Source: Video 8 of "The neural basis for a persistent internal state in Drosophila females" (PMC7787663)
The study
The authors use light to activate pC1 neurons, a group of Doublesex-expressing (Dsx+) cells in the female fly brain, then examine behaviour towards males, wiring in an electron microscopy volume, and brain activity.

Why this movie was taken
It is part of the imaging of individual Dsx+ cells in a living female under a two-photon microscope. Dsx+ neurons express the calcium indicator GCaMP6s. The red-light-activated channel csChrimson is expressed by the pC1-A driver line, which labels one pC1d and one pC1e cell per hemisphere. The single panel is a maximum Z-projection of pC1 cells in the left hemisphere. Colour shows calcium change relative to baseline, (F(t)-Fo)/Fo; no colour bar is printed, but dark blue appears to be low and lighter blue/cyan higher. The movie covers 5 min before, 5 min during and 9.5 min after light activation, sped up 20 times. No clock or scale bar is visible in the frames supplied.

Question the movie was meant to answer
Does calcium in Dsx+ pC1 cells change in relation to pC1-A activation, in which cells, and with what time course?

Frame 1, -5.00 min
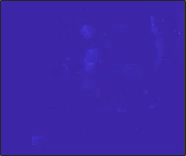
The pC1 neurons are Doublesex-expressing cells of the female brain, and other work shows that they combine cues from males, such as song and pheromones, with mating status to bias social behaviour [PMC9045819]. They include several subtypes. Here only pC1d and pC1e, one of each per hemisphere, carry csChrimson, whereas GCaMP6s reports calcium across the wider Dsx+ population. Red light should open csChrimson, letting cations in and depolarising these two cells, which RNA profiling shows to be cholinergic [PMC7787668]. Voltage-gated calcium channels would then admit calcium, and synaptic output could recruit other pC1 cells. The experiment therefore asks whether activity stays within the driven pair or spreads, and whether it ends with the light or outlasts it, as recurrent excitation or slow neuromodulation might allow.

At the start of the recording, with no light delivered, the population is quiet: calcium sits close to each cell's baseline almost everywhere. Two neighbouring soma-sized patches lie slightly above baseline, along with a faint elongated strip and a few weak spots, probably from modest spontaneous activity, though noise or slight brain movement could do the same. Because the map shows change relative to baseline, silent cells blend into the background, so neither cell number nor the identity of pC1d and pC1e can be read from this frame.

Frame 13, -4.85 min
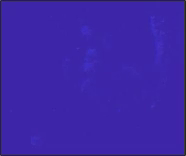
The pC1 population stays at rest: over these nine seconds no cell body fires a clear calcium transient, as expected with csChrimson still undriven. The two neighbouring soma-sized patches remain slightly above baseline in the same places, fading a little, while the elongated strip becomes marginally more continuous. These shifts are too small to treat as responses.

The patches' persistence makes random noise, which I offered earlier, a less likely explanation for them. In other neurons, GCaMP6s signal from a brief burst usually decays within a few seconds, so a lasting slight elevation probably reflects low ongoing firing, slowly drifting resting calcium, or an offset from how Fo was set. The strip could be a neurite bundle, but slight brain movement across a fluorescent edge would look similar. For now, this weak, uneven baseline is what any light-evoked rise must exceed.

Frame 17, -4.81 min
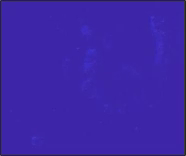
The pC1 population remains at rest: over these two to three seconds, no soma shows a distinct calcium transient, and activity does not spread from one cell to another. The same soma-sized patches and elongated strip stay slightly above baseline, with changes no larger than the flicker between neighbouring frames.

The smallest specks come and go, so they are probably detection noise, which dividing by a low Fo would exaggerate. The interval is too short to separate tonic firing from a lingering GCaMP6s signal or a baseline offset in the steadier patches. With no light yet delivered, none of this weak signal can be attributed to csChrimson-driven pC1d or pC1e.

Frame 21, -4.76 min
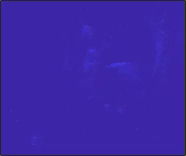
The pC1 population is still mostly at rest, although one site between the soma-sized patches and the elongated strip now rises above baseline for the first time. Over about three seconds, a narrow band appears along one border of a previously faint area, with a weaker haze beside it. A spontaneous calcium transient in a neurite or cell could produce this, and GCaMP6s rises fast enough.

Slight brain movement remains possible, because a cell shifting against its Fo image gives a signal along one edge, whereas a firing soma should brighten throughout. Against a shared movement, the paired patches and the strip as a whole hold their level and place while the band appears, so a local calcium rise is at least as likely. If the band reflects calcium, it should fill out and decay over seconds; an abrupt loss would favour movement. Either way, it precedes the light, so csChrimson activation of pC1d or pC1e cannot explain it.

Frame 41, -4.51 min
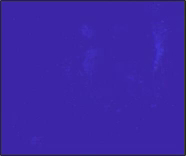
One pC1 cell or process probably fired a brief spontaneous calcium transient and returned to rest. The band seen earlier filled out within two to three seconds into a tapered patch with a continuous interior, stayed near its peak for about two seconds, then faded in place over about six and was almost gone. This fast rise and slower fall fits a short burst reported by GCaMP6s, and no neighbouring site shifts or changes with it, which makes brain movement a poor explanation, although a purely local focus change could still mimic it. The shape suggests a soma with a neurite, or a thick neurite, but does not settle which.

The paired patches did not brighten, so the event did not visibly recruit them. The elongated strip rose as the patch faded, but it sharpened along a narrow line, so movement remains as plausible there as activity passing between cells. Before csChrimson is driven, pC1 activity is therefore low but probably not silent, and a light response must be larger or longer than this.

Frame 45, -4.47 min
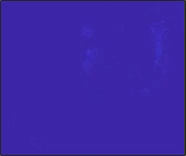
The pC1 population stays near rest, and the elongated strip is now falling back toward its baseline. Over about two to three seconds its narrow core dims in steps and its far end fades most, leaving a more diffuse strip. GCaMP6s could fall this way as calcium is cleared from a neurite after a weak burst. A small shift of the brain would also blur a sharp line, and a faint, distant patch fades over the same seconds, so movement remains a live alternative.

The paired soma-sized patches persist, the lower one marginally stronger, but that change is within frame-to-frame flicker. It gives no good evidence that activity passed from the strip to these cells. The strip's rise has therefore not grown into lasting activity across the population. Before csChrimson is driven, these small fluctuations appear to subside locally, giving a useful comparison for any persistent response after pC1d and pC1e are activated.

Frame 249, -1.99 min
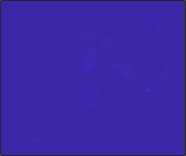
The pC1 population is still resting, but one cell or process shows weak calcium fluctuations without a lasting population-wide rise. The tapered structure between the paired soma-sized patches and the elongated strip, which flared earlier, is faintly raised, returns to baseline, is raised again throughout its interior for roughly 20 seconds and is weaker now. Even its strongest return reaches less than half the earlier flare. Its reappearance in the same shape supports intermittent spontaneous firing, though focus shifts could still contribute.

The paired patches and a soma far from the cluster behave differently: all sink to baseline and then climb slowly back together, the lower patch most. A common slow sag and return over minutes fits a small displacement away from and back to the Fo image, or a shared change in resting calcium, better than independent firing of each cell. The tapered structure follows its own faster course, so that slow component does not explain it. This activity precedes the light, so it probably reflects intrinsic excitability, background synaptic input or slow movement rather than csChrimson-driven pC1d or pC1e.

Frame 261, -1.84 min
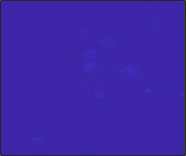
The pC1 population stays near rest. A rounded profile beside the paired patches rises slightly above baseline, from a few spots to a fuller outline with a dimmer centre. This is probably a soma, because GCaMP6s is largely kept out of the nucleus and a small cytoplasmic calcium rise would appear as a ring. The rise is weak and its larger neighbours do not follow, so it looks like local background activity rather than recruitment.

The tapered structure holds for about three seconds, drops to baseline, then returns a few seconds later, narrower than before. Its signal here is only a fraction of its earlier flare and close to the lowest level the map can show, where noise and video compression can make a weak signal vanish abruptly. The flicker therefore argues neither for a burst nor against the intermittent firing suggested by its fuller rises. The paired patches stay steady throughout, so no shared movement is evident.

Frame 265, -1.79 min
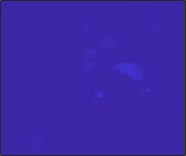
One pC1 cell or process is probably entering another spontaneous burst. Within about three seconds the tapered structure goes from a patchy, weak signal to a continuous rise through its interior, in much the same place and shape as its earlier flare and at about the same height. GCaMP6s can rise this fast when voltage-gated calcium channels open during a burst. The recurrence strengthens the case for intermittent firing. A local focus change is not excluded, because the rise fills a crescent with one sharp border rather than a rounded soma; a gradual decay in place would favour calcium.

The small patch below the paired cells also rises about threefold, to a compact spot. The two sites could share synaptic input or belong to one neuron. A movement common to the field is less likely, since the paired patches and the rounded soma stay flat. The activity is therefore local, and with the light still off, csChrimson cannot be the cause.

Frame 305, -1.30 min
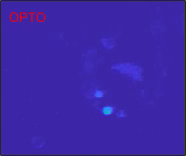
The light is now on, as the OPTO mark shows despite the calculated time, and pC1-A activation is producing a strong, local calcium response. Three compact sites below the paired patches respond in sequence. The one that becomes strongest, nearer the cluster's centre, and the moderate site above it both rise as soon as the mark appears; the weakest follows about two seconds later. The moderate site is the small spot seen before, which had faded to near baseline before it jumped. The fast, selective rise fits csChrimson depolarising pC1d and pC1e and opening voltage-gated calcium channels; leaked red light should lift the whole field. The two sites with no visible delay are the best candidates for the driven pair, and the weakest may be a recruited cell, but separate neurites of one cell could look the same.

The rounded soma's rim strengthens slightly, while the paired patches are not recruited. The tapered structure climbed further after its rise and has held level for nearly 30 seconds, unchanged as the light comes on. That is too long for one brief burst, so sustained activity is more likely there, although a local focus change could also hold it.

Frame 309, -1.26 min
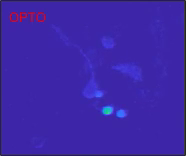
PC1-A activation is now engaging more of the Dsx+ population, at clearly different rates. Within about two to three seconds, the strongest site climbs close to its peak, and its weak, later-starting neighbour jumps past the moderate site, which has already levelled off. Rank by brightness is thus changing, and so height alone is a poor guide to which sites are the driven pair. The neighbour's delay of a few seconds could mean synaptic recruitment, or slower calcium build-up in a csChrimson cell; the two prompt sites fit direct drive best.

Beside the moderate site, a teardrop-shaped soma and its long, thin neurite rise together from near baseline, about as late as the neighbour, showing the unipolar form typical of insect neurons. Its calcium rise is small but fills the cell's outline while neighbouring sites stay in place, so activity explains it better than movement. It is probably weakly recruited, though low csChrimson expression could also give a weak response. The rounded soma fills in slightly, whereas the tapered structure starts to fade, so the light is not raising every cell.

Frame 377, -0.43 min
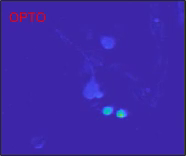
PC1-A activation is settling into sustained, uneven activity. The two strongest compact sites are now comparable: the later one climbs mostly within about 8 seconds, then more slowly, overtaking its neighbour, which slips by about a sixth and levels off. Continued csChrimson drive, balanced by calcium clearance, could hold such plateaus, with the slip reflecting spike adaptation or channel desensitisation. The near-match keeps this pair in play as driven pC1d and pC1e, but the later site's delayed start fits strong recruitment just as well, and the prompt moderate site remains an alternative member.

The teardrop soma rises over about 15 seconds and stays raised, while the rounded soma fills in more slowly. This fits weaker synaptic recruitment, perhaps with slow modulation. The teardrop cell's far neurite fades while its soma holds: thin processes can clear calcium faster, but a small focus drift could also hide it. The tapered structure, which began falling within seconds of light onset, decays to near baseline in about 15 seconds. Inhibition or a spontaneous end to its activity could do this, so recruitment remains selective.

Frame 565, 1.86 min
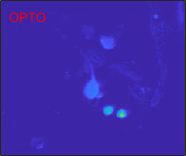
The Dsx+ population now splits into two strongly activated compact sites at a plateau and a teardrop soma that is still gaining calcium. The two sites hold almost level for over two minutes, so driven calcium entry and clearance are probably near balance. The teardrop soma changes little at first, then climbs steadily to about twice its early level, while the rounded soma rises and then slips back a little. The upper of the paired patches also starts to rise, weakly.

GCaMP6s responds within seconds, so the teardrop cell's climb reflects slow biology: probably accumulating recurrent or neuromodulatory excitation, or gradual calcium build-up within the cell. The moderate site beside it wavers but ends about where it began, so the soma overtakes it by rising, and such different courses argue against a shared light artefact.

The teardrop cell's near neurite strengthens with its soma while the far part only comes and goes, so drift now explains that fading better than faster clearance. The tapered structure has one brief event, rising within about four seconds and fading over about eight, without the strip or its neighbours moving. It resembles the event before the light, so it probably fires on its own schedule, which makes its earlier loss poor evidence of inhibition.

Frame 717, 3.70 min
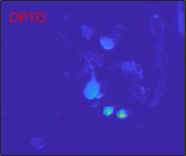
The driven network is still gaining calcium late in the light period. The teardrop soma climbs gradually by about a third, most strongly away from its neurite, and the rounded soma dips and then rises more weakly. The upper of the paired patches doubles, filling its whole soma-like outline, so recruitment is probably widening to a cell that showed no clear response when the light came on. A faint rim also appears on another soma beside the rounded one, too weakly to exclude focus. Because GCaMP6s follows calcium within seconds, these slow climbs probably reflect accumulating recurrent or modulatory input, or slow calcium build-up within each cell.

The compact site nearer the teardrop soma creeps up by about a tenth while its neighbour dips slightly, so the plateaus are not perfectly steady. The moderate site strengthens over the same period.

The tapered structure fires twice more, about 80 seconds apart, each time filling its broad form within about four seconds; the first event fades over about ten, and the second is at its peak now. Between events only a thin diagonal remains. The nearby somata do not shift when it fills, so repeated spontaneous calcium events are more likely than focus changes, and they show no clear link to the light.

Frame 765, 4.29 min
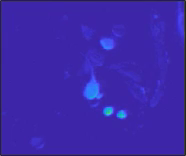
PC1-A activation has just ended, as the loss of the OPTO mark shows, and the network is decaying unevenly rather than switching off. Up to that point the two strongest compact sites hold their plateau. Within about 8 seconds of darkness, the one farther from the teardrop soma loses over a quarter of its signal, while its neighbour has barely dropped. csChrimson closes within a fraction of a second, so the prompt fall reflects the end of drive, direct or relayed, blurred by calcium clearance and GCaMP6s decay.

The upper of the paired patches also falls. It peaks about 15 seconds before the light ends, slips a little, then drops further in darkness, so its slow recruitment seems to depend largely on continuing drive, although its early start means another influence contributes. The teardrop soma dims only slightly and the rounded soma barely changes. Their retention of calcium hints at activity that outlasts the light, through recurrent excitation or slow modulation, but this is too early to exclude slow clearance after minutes of loading. The teardrop cell's far neurite fades, though drift has hidden it before.

The tapered structure's event fades over about 12 seconds and ends before the light does, leaving a thin diagonal, so light-off did not cause its loss.

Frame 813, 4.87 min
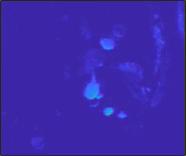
Without light, the Dsx+ cells are separating by how long they hold calcium. The compact site farther from the teardrop soma falls steadily, losing about half its light-driven signal within 20 seconds and about three quarters within 40, and ends dimmer than that soma. Its neighbour loses about a third and then slows. Even the faster fall exceeds the few seconds GCaMP6s usually needs, so residual firing or slow calcium clearance probably stretches it. The upper of the paired patches follows the faster course and is back to a low level, so it too depends on continuing drive.

The teardrop and rounded somata stay almost level, as does the moderate site. This strengthens the case for activity outlasting csChrimson drive, perhaps through recurrent excitation or slow modulation. It is not proof: a large soma has less membrane per volume than a small profile and could clear calcium more slowly. The two compact sites' unequal decay suggests they differ in sustaining input or calcium handling, even if both are directly driven.

The elongated strip strengthens late along a narrow line, and about ten seconds later the tapered structure begins another of its rapid rises. Its earlier events in the light came without the strip, and the nearby somata do not shift, so renewed activity in the tapered structure is more likely than one focus change.

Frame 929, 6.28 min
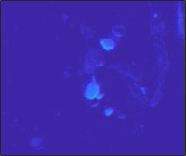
Two minutes into darkness, the Dsx+ network is splitting further: the two strongest compact sites lose calcium while their neighbours hold theirs longer. The site farther from the teardrop soma fades steadily almost to baseline. Its partner stays level for most of the interval, then loses about half its remaining signal in the last 40 seconds or so. The teardrop soma declines gradually by about a sixth. The rounded soma holds its signal, but increasingly along its lower edge, and the moderate site is, if anything, slightly stronger.

The moderate site is about as small as the fading profiles, so the size-dependent clearance I raised earlier cannot alone explain which sites persist. Continued firing without csChrimson drive, supported by recurrent excitation or slow modulation, now looks more likely, though cell-specific calcium handling remains possible and slight displacement may be starting to add an edge signal.

The tapered structure reaches its peak and fades in place within about 20 seconds, as a calcium event would, while the strip stays strong for some 20 seconds longer and then declines over about a minute. Their different courses make one shared focus shift unlikely, although the strip's narrow line could still reflect movement.

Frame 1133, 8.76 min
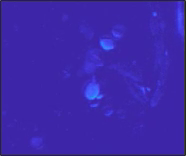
The Dsx+ network now separates into sites that lose their light-evoked signal and somata that keep part of theirs much longer. Over a little more than two minutes the second strong compact site pauses, then falls to a weak crescent, while its partner stays near baseline. The teardrop soma's interior has declined steadily to about half its level at light-off, more than four minutes into darkness. The moderate site and the rounded soma also slip, but stay well above baseline. A decline this slow is far longer than GCaMP6s decay, so continued firing or a lasting calcium elevation that is itself running down is likely.

If the two strong compact sites really are driven pC1d and pC1e, their elevated calcium is not needed to hold the others up. A reverberating loop through them then looks less likely than recurrence among other cells, slow modulation or intrinsic persistence. Their identity is unproven, though: the moderate site, which rose as promptly, has kept most of its signal.

Several profiles, including the fading crescent and the rounded soma, now keep signal mainly along the same edge, so slight displacement exaggerates these remnants; the teardrop's fading interior is the better guide. The tapered structure fires one more brief event in the middle of the interval.

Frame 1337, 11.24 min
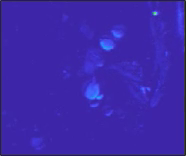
The recruited Dsx+ somata still hold some raised calcium about six and a half minutes after the light, and their decline has slowed. The teardrop soma's interior changes little, at somewhat under half its level at light-off. The rounded soma looks unchanged mainly because its lower edge stays strong; the rest of it keeps only a weak rise. The compact sites' crescents are already near baseline and hold there. The fainter soma beside the rounded one doubles over about a minute and a half and then levels off, mostly along one edge; it may be gaining activity late, although slight displacement could produce that crescent. Persistence without csChrimson drive, and without a high signal in the two strong compact sites, continues to favour slow modulation, recurrence among recruited cells or intrinsic persistence.

The tapered structure fills within a few seconds, peaks twice, then fades in place over about 40 seconds. That gradual decay, with the neighbouring somata unmoved, fits a longer calcium event of the kind it has shown before.

A punctum far from the somata rises to the field's highest relative signal, mostly in a jump of about 15 to 20 seconds, then partly falls. It could be a neurite varicosity, but it has also been creeping steadily along since the light period, so movement of a small bright structure over low Fo is equally plausible, and no neighbour follows.

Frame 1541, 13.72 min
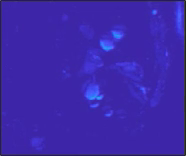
The recruited Dsx+ somata still hold some raised calcium nearly nine minutes after the light, longer than csChrimson closure or GCaMP6s decay can explain. The teardrop soma's interior dims by about a fifth, while the rounded soma keeps a strong lower rim over a weak upper part. The fainter neighbour barely changes at first, then brightens in the last 40 seconds or so. Late activity is possible there, but these somata, the moderate site and the compact sites' crescents all favour the same edge, so displacement probably contributes and may supply much of the rim signal. The teardrop's broad interior signal, though declining, still supports real persistence through slow modulation, recurrence or intrinsic activity.

The tapered structure stays faint, then fills and sharpens along one border within the last seconds. It has done this before, during and after the light, so it is not evidence of a delayed response. The distant punctum holds for about a minute and a half, then loses most of its signal within about 50 seconds, with no matching fall in the somata, so they do not depend on it.

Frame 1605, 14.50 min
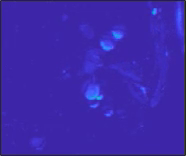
The recruited Dsx+ somata keep some raised calcium to the end of the recording, about nine and a half minutes after csChrimson drive stopped. The teardrop soma is now level, its interior at about two fifths of its light-off value, the rounded soma keeps mainly its lower rim, and the fainter neighbour holds its late gain. The two compact sites stay at weak crescents, so the recruited cells do not seem to need strong ongoing calcium activity there, if those sites really are pC1d and pC1e. Slow modulation, recurrence among recruited cells or intrinsic persistence remain the likely causes; this movie cannot separate them.

The moderate site strengthens gradually and exceeds the interior of the teardrop soma beside it. Its signal hugs the edge it shares with that soma's bright rim, so slow displacement could contribute as much as late firing.

The tapered structure peaks, then fades in place to a thin diagonal within about 15 seconds while the somata stay steady, the same fast rise and slower fall as its earlier events, so recurring spontaneous calcium activity is the simplest reading. The distant punctum recovers to about two thirds of its earlier peak, then changes shape, which points more to movement than to varicosity calcium.

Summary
PC1-A activation drives a few Dsx+ sites strongly and recruits others, some of which keep part of their calcium long after the light. Times are frame-label times; the OPTO mark shows the light on from about -1.36 min to 4.13 min. If that span is the stated five minutes, real intervals are about a tenth shorter than the labels. Beforehand, calcium is near baseline, with slow weak changes in the paired patches and occasional events in the tapered structure. By -1.30 min, a compact site and the moderate site have risen at once, as expected if csChrimson depolarises pC1d and pC1e; a second compact site, the teardrop soma and its neurite follow within a few seconds, and the rounded soma fills in. The teardrop soma keeps climbing to 3.70 min, and the upper of the paired patches joins it slowly, probably through synaptic or modulatory recruitment. In darkness, that patch and the second compact site fall within about half a minute, the first compact site over three to four minutes. The teardrop soma's interior halves in about four minutes, then levels off. The moderate site and the rounded soma's lower edge stay raised to 14.50 min, while a fainter soma brightens in two late steps.

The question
The movie answers this partly. Calcium changes clearly with pC1-A activation: prompt sites rise with the light (-1.30 min), others within seconds (-1.26 min), and the teardrop, rounded and upper patch somata climb for minutes (-0.43 to 3.70 min). The time course also differs after light-off (4.29 to 8.76 min): half the signal is lost in about 20 seconds at one compact site, 100 seconds at the other and four minutes in the teardrop soma, whose interior still holds about two fifths of it at the end. It does not identify pC1d, pC1e or the other cells, because csChrimson is not shown. Latency favours the first compact site and the moderate site as the driven pair; strength favours the two compact sites; any of them could be neurites. Late edge-shaped signals show that displacement contributes, so the teardrop's interior is the safest evidence of persistence. One female, without a no-csChrimson control, cannot establish generality or mechanism.

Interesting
1. The teardrop soma outlasts the two strongest compact sites, though it runs down. pC1d/e may trigger a lasting state held by recurrence among other cells, slow modulation or intrinsic persistence; connectomic work finds reciprocal wiring between pC1d and aIPg neurons [PMC7787668], which this movie does not show. I am fairly confident of the difference, not the cause. Silencing the driven cells optically after light-off, then blocking chemical transmission, would separate these.

2. Onset and offset sort the sites differently. The second compact site starts about two seconds or more after the first yet becomes as strong and falls fastest, while the moderate site starts promptly and persists. The second site may be a recruited cell that needs continuing input, or a driven cell with different calcium handling. I am confident of the order, unsure of the identities. Driving each type separately with csChrimson visible would test this.

3. The tapered structure has repeated events before, during and after the light, most rising in about 4 to 6 seconds and fading in about 6 to 12, while the nearby somata do not shift. Spontaneous calcium activity is more likely than focus change, but whether it belongs to a pC1 cell is unknown. Recording it with a calcium-insensitive red marker for motion correction would tell.

